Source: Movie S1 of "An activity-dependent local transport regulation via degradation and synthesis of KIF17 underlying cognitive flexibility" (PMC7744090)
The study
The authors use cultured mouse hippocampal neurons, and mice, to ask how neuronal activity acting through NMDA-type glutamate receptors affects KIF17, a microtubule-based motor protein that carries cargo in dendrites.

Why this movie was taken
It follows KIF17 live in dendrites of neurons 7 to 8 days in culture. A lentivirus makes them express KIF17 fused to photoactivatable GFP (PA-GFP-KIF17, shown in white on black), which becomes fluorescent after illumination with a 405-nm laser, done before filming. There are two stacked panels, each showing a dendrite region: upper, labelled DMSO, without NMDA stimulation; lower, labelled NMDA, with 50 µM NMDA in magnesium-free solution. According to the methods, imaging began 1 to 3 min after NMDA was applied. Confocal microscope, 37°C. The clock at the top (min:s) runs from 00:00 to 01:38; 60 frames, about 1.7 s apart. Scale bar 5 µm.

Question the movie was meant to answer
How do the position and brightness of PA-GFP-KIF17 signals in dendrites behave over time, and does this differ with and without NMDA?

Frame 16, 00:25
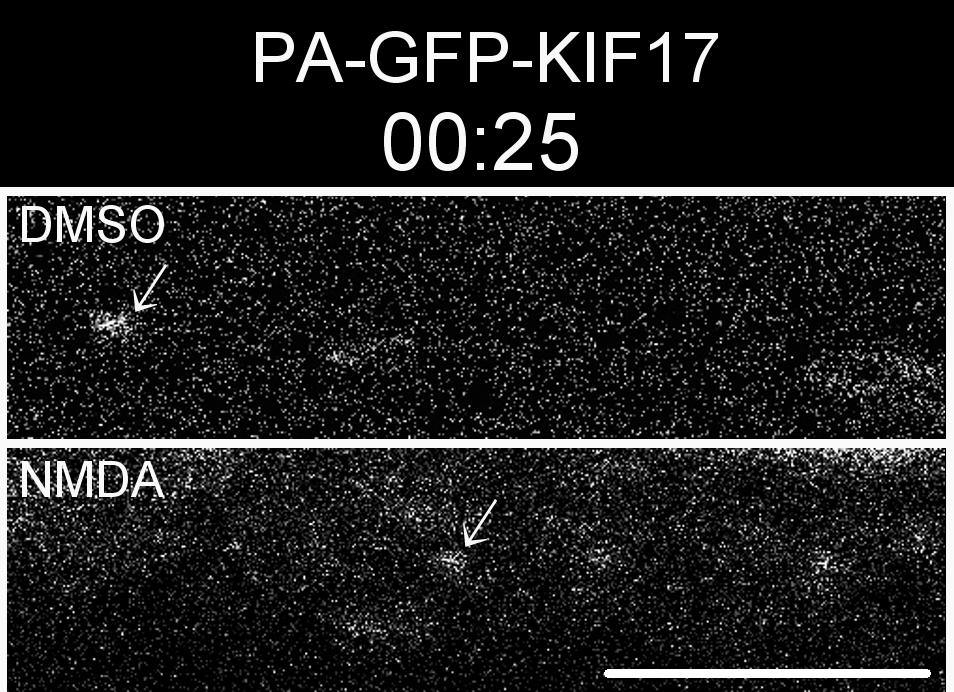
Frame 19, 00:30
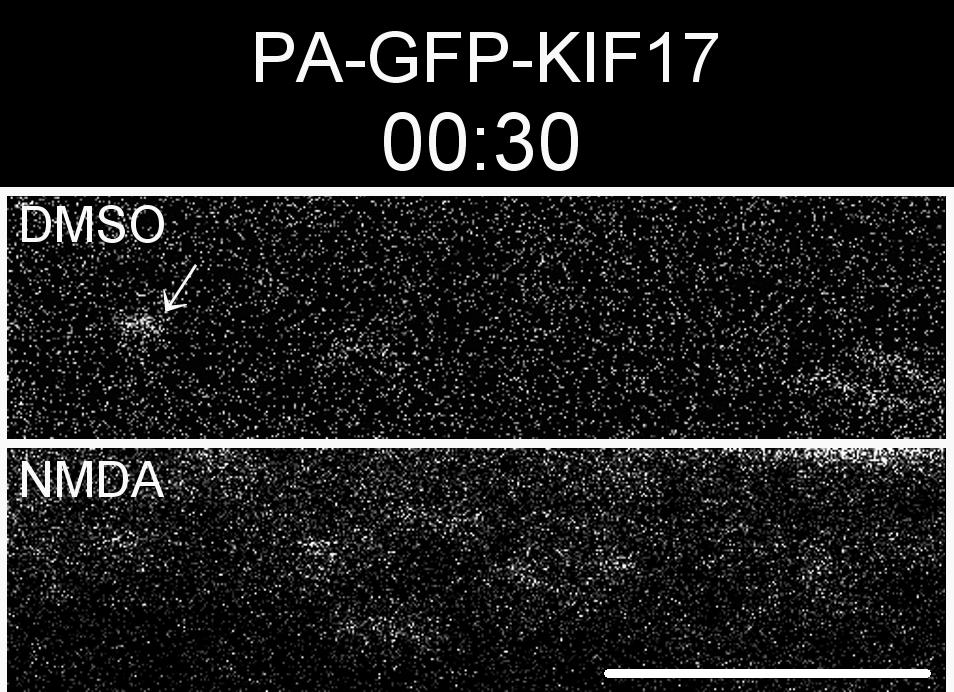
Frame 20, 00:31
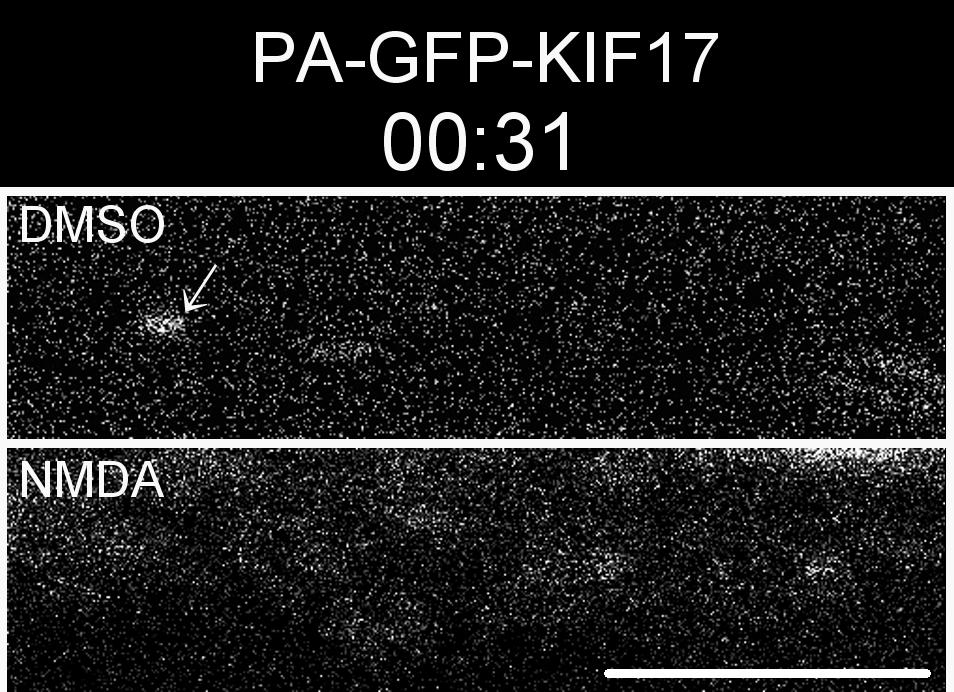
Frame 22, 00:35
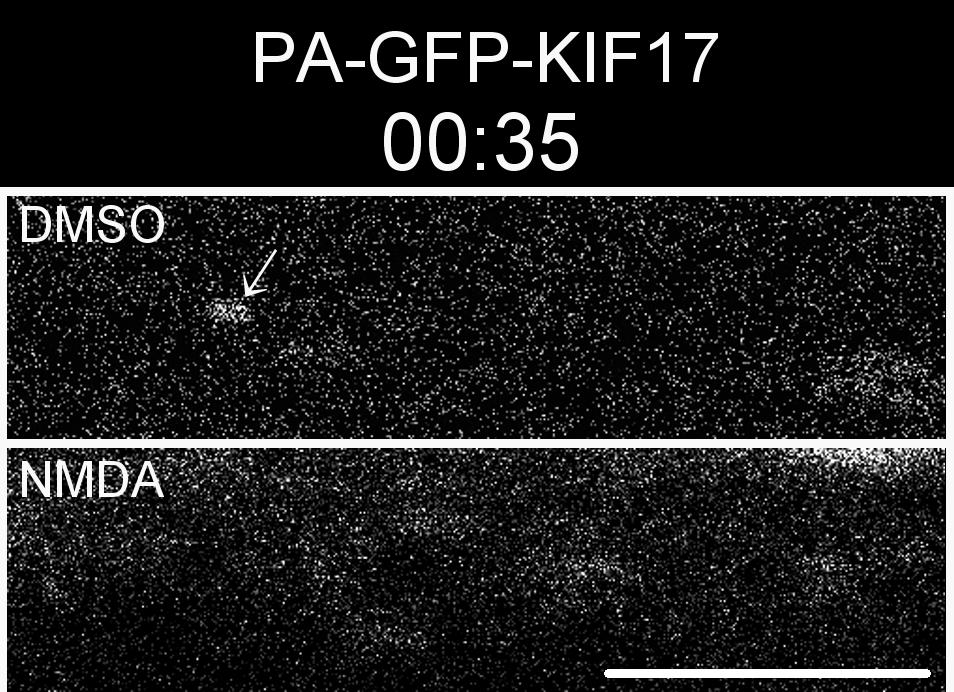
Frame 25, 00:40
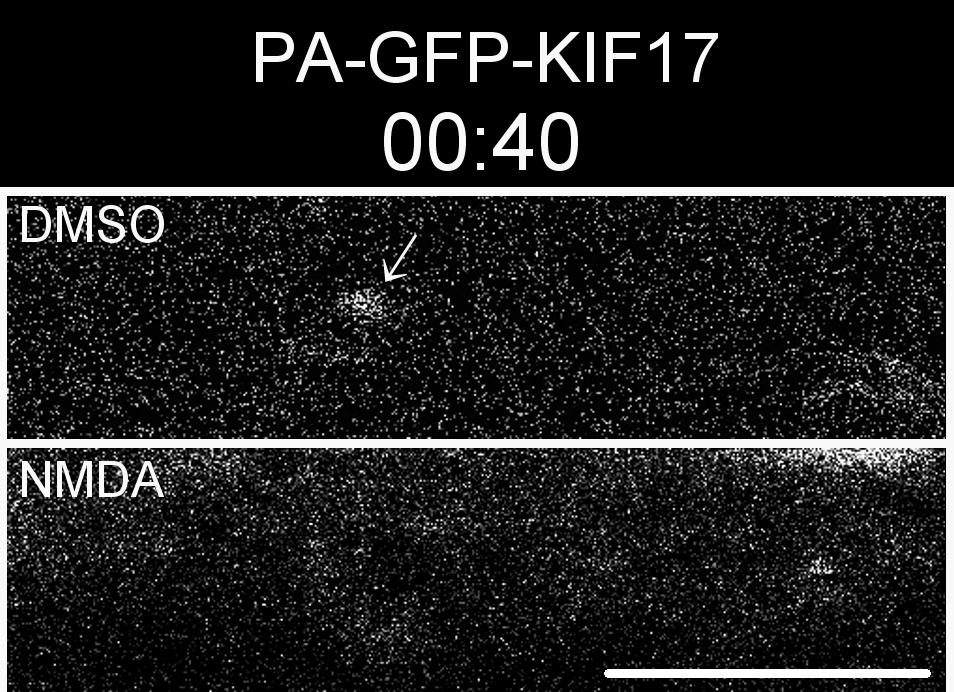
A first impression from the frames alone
The NMDA traveller spreads while still creeping, then disappears: a two-step loss. Seen: the compact cluster slows from about 26 s and becomes a looser patch at 30 s. The patch creeps about 0.7 µm on the same heading until about 35 s, keeping most of its total signal by the notes' estimate, then falls into background by 40 s and does not clearly return. Known: proteolytic cleavage alone does not destroy GFP fluorescence, and full proteasomal clearance of a large cluster within about 10 s would be unusually fast. Inference: coming apart before vanishing fits cargo or scaffold release, or cleavage that frees diffusible GFP fragments, better than destruction in place. Defocus remains a real alternative because this cluster dimmed and recovered near 15 s.

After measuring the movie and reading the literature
A motor protein cluster loosens before it fades
In the single NMDA-treated dendrite filmed, one moving cluster of the motor protein KIF17 slowed, looked looser for a few seconds and then faded, but it had loosened and recovered once before and a one-frame bright spot appeared at the same place 16 seconds later, so it may only have slipped out of focus.

The test that would decide this, a z-stack or a cargo marker during the loss, does not exist in the data, so the cause stays open. What follows rests on one vanishing event in one dendrite.

KIF17 carries NMDA-receptor cargo along dendrites. The source paper reports that moving PA-GFP-KIF17 puncta stop for about 5 s and disappear after NMDA, and reads this as degradation. The first reader proposed that the cluster comes apart first.

The loosening is real but modest. The traveller slows from 0.46 to 0.16 µm/s at about 25 s and creeps a further 0.78 µm over frames 19-22. A dimmed copy of the compact cluster, pasted into traveller-free frames, never looked as loose as frames 19 and 21; frames 20, 22 and 23 are too faint to separate. The core signal roughly halves, while signal within 0.92 µm is unchanged within a large error until frame 22, then reaches background by frame 25.

Several measurements go against 'coming apart'. The same cluster loosened at 15-16 s and was compact again at 18 s. Its core/total ratio in the patch overlaps some of its earlier moving frames and the untreated traveller, which is that loose throughout. At 51 s a compact spot with about two-thirds of its signal appears within about 0.2 µm of the last patch, the strongest unmarked event in the region; it lasts one frame and may be another particle. One of four stationary spots fades over the same period, though the other three do not.

Some favour it. The untreated traveller pauses twice without loosening further. In Movie S7 one NMDA-treated spot of newly made KIF17 slows and then lengthens along the dendrite, but it narrows slightly across, loses part of its signal and does not vanish.

Soluble GFP fragments cannot form the visible patch: they would diffuse away within a frame (established knowledge), whereas the patch grows by under 0.1 µm in sigma over seconds. They could still be the last step.

I put loss of focus at about 50% and physical loosening at about 30%. The creep speed is near that of puncta the authors saw moving into PSD95 clusters, but no marker tests that here. The paper has the pause and the loss and an unloading-first model; it plots intensity, not width. What remains new is small: a measured, brief loosening, and the caution that falling spot intensity in one plane does not by itself show degradation. The image of Fig. 6 was not opened.

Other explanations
1. Physical loosening of a KIF17 assembly before loss, about 30%. For: looser than dimming explains in 2 of 5 frames; wide-aperture total compatible with conservation; one S7 spot elongates after slowing; the untreated traveller pauses twice without loosening. Against: 1 vanishing event, the 15 s precedent, the frame-32 spot, core/total overlap with earlier and untreated frames, S7 spot neither widens in both axes nor vanishes. Untested: cargo marker, CaMKII, proteasome or calpain inhibitors on spot width.
2. Proteasomal destruction in place (authors' reading) as the full account, about 10%. For: lactacystin and MG132 protect KIF17 on blots. Against: core falls before the wide-aperture total does (large errors). The movie cannot test the proteasome.
3. Soluble GFP fragments forming the visible patch, under 5%. Sigma grows from about 0.13 to about 0.2 µm over about 5 s, an effective D of order 0.01 µm²/s or less (inference); free cytoplasmic GFP is around 10 µm²/s or more (established knowledge) and would clear the area within a frame. Calpeptin and a caspase-3 inhibitor did not prevent KIF17 loss after high KCl (text; that is not the NMDA assay). Soluble release as the last step is not excluded.
4. Merging with the stationary spot at x=605, about 3%: no lasting step up (block core means 34, 24, 41, 28), though it is noisy and higher in frames 31-38.
5. Bleaching, about 2%: panel mean falls about 8% over the movie; 3 of 4 stationary spots persist.

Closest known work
PMC7744090 (source, opened in passages): the nearest. Same pause and vanishing of the same puncta, and an unload-then-degrade model. Left as new: only the measured loosening for a few seconds before the loss, in one event.
PMC5411814 (opened in passages): KIF1A and synaptotagmin-IV puncta enter dendritic spines and some disappear there (24% for KIF1A); the authors discuss unloading and diffusion of the motor. Same: dendritic kinesin spots that disappear after leaving shaft transport. Differs: another kinesin, minutes, no spreading step in the passages read.
PMC6245759 (opened in passages): cites Guillaud 2008 for CaMKII control of KIF17-Mint1 binding; photoreceptors, no dendrite clusters.
PMC13219515 (abstract only): NMDA-driven calpain cleavage of G3BP1 and granule disassembly; different structure.
Guillaud 2003 (PMC6742138) and Guillaud 2008 were seen only as references in a check, not opened.

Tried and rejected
Dimming only: rejected for frames 19 and 21, not for 20, 22, 23. Panel-wide focus jump: no step in static-structure gain, but one of four stationary spots fades, so slow drift is not excluded. Rise of surrounding signal: near/far ratio 1.14, 1.12, 1.11 in frames 19, 20, 24 against roughly 1.0 before, inconclusive. Lasting absorption by the stationary spot: not seen. Two analyses returned no output and were rerun on cropped data. Arrow overlays dominate the kymographs, so these were not used for intensity. Searches returned no title or abstract on KIF17 puncta spreading before they disappear; full texts were not searched.

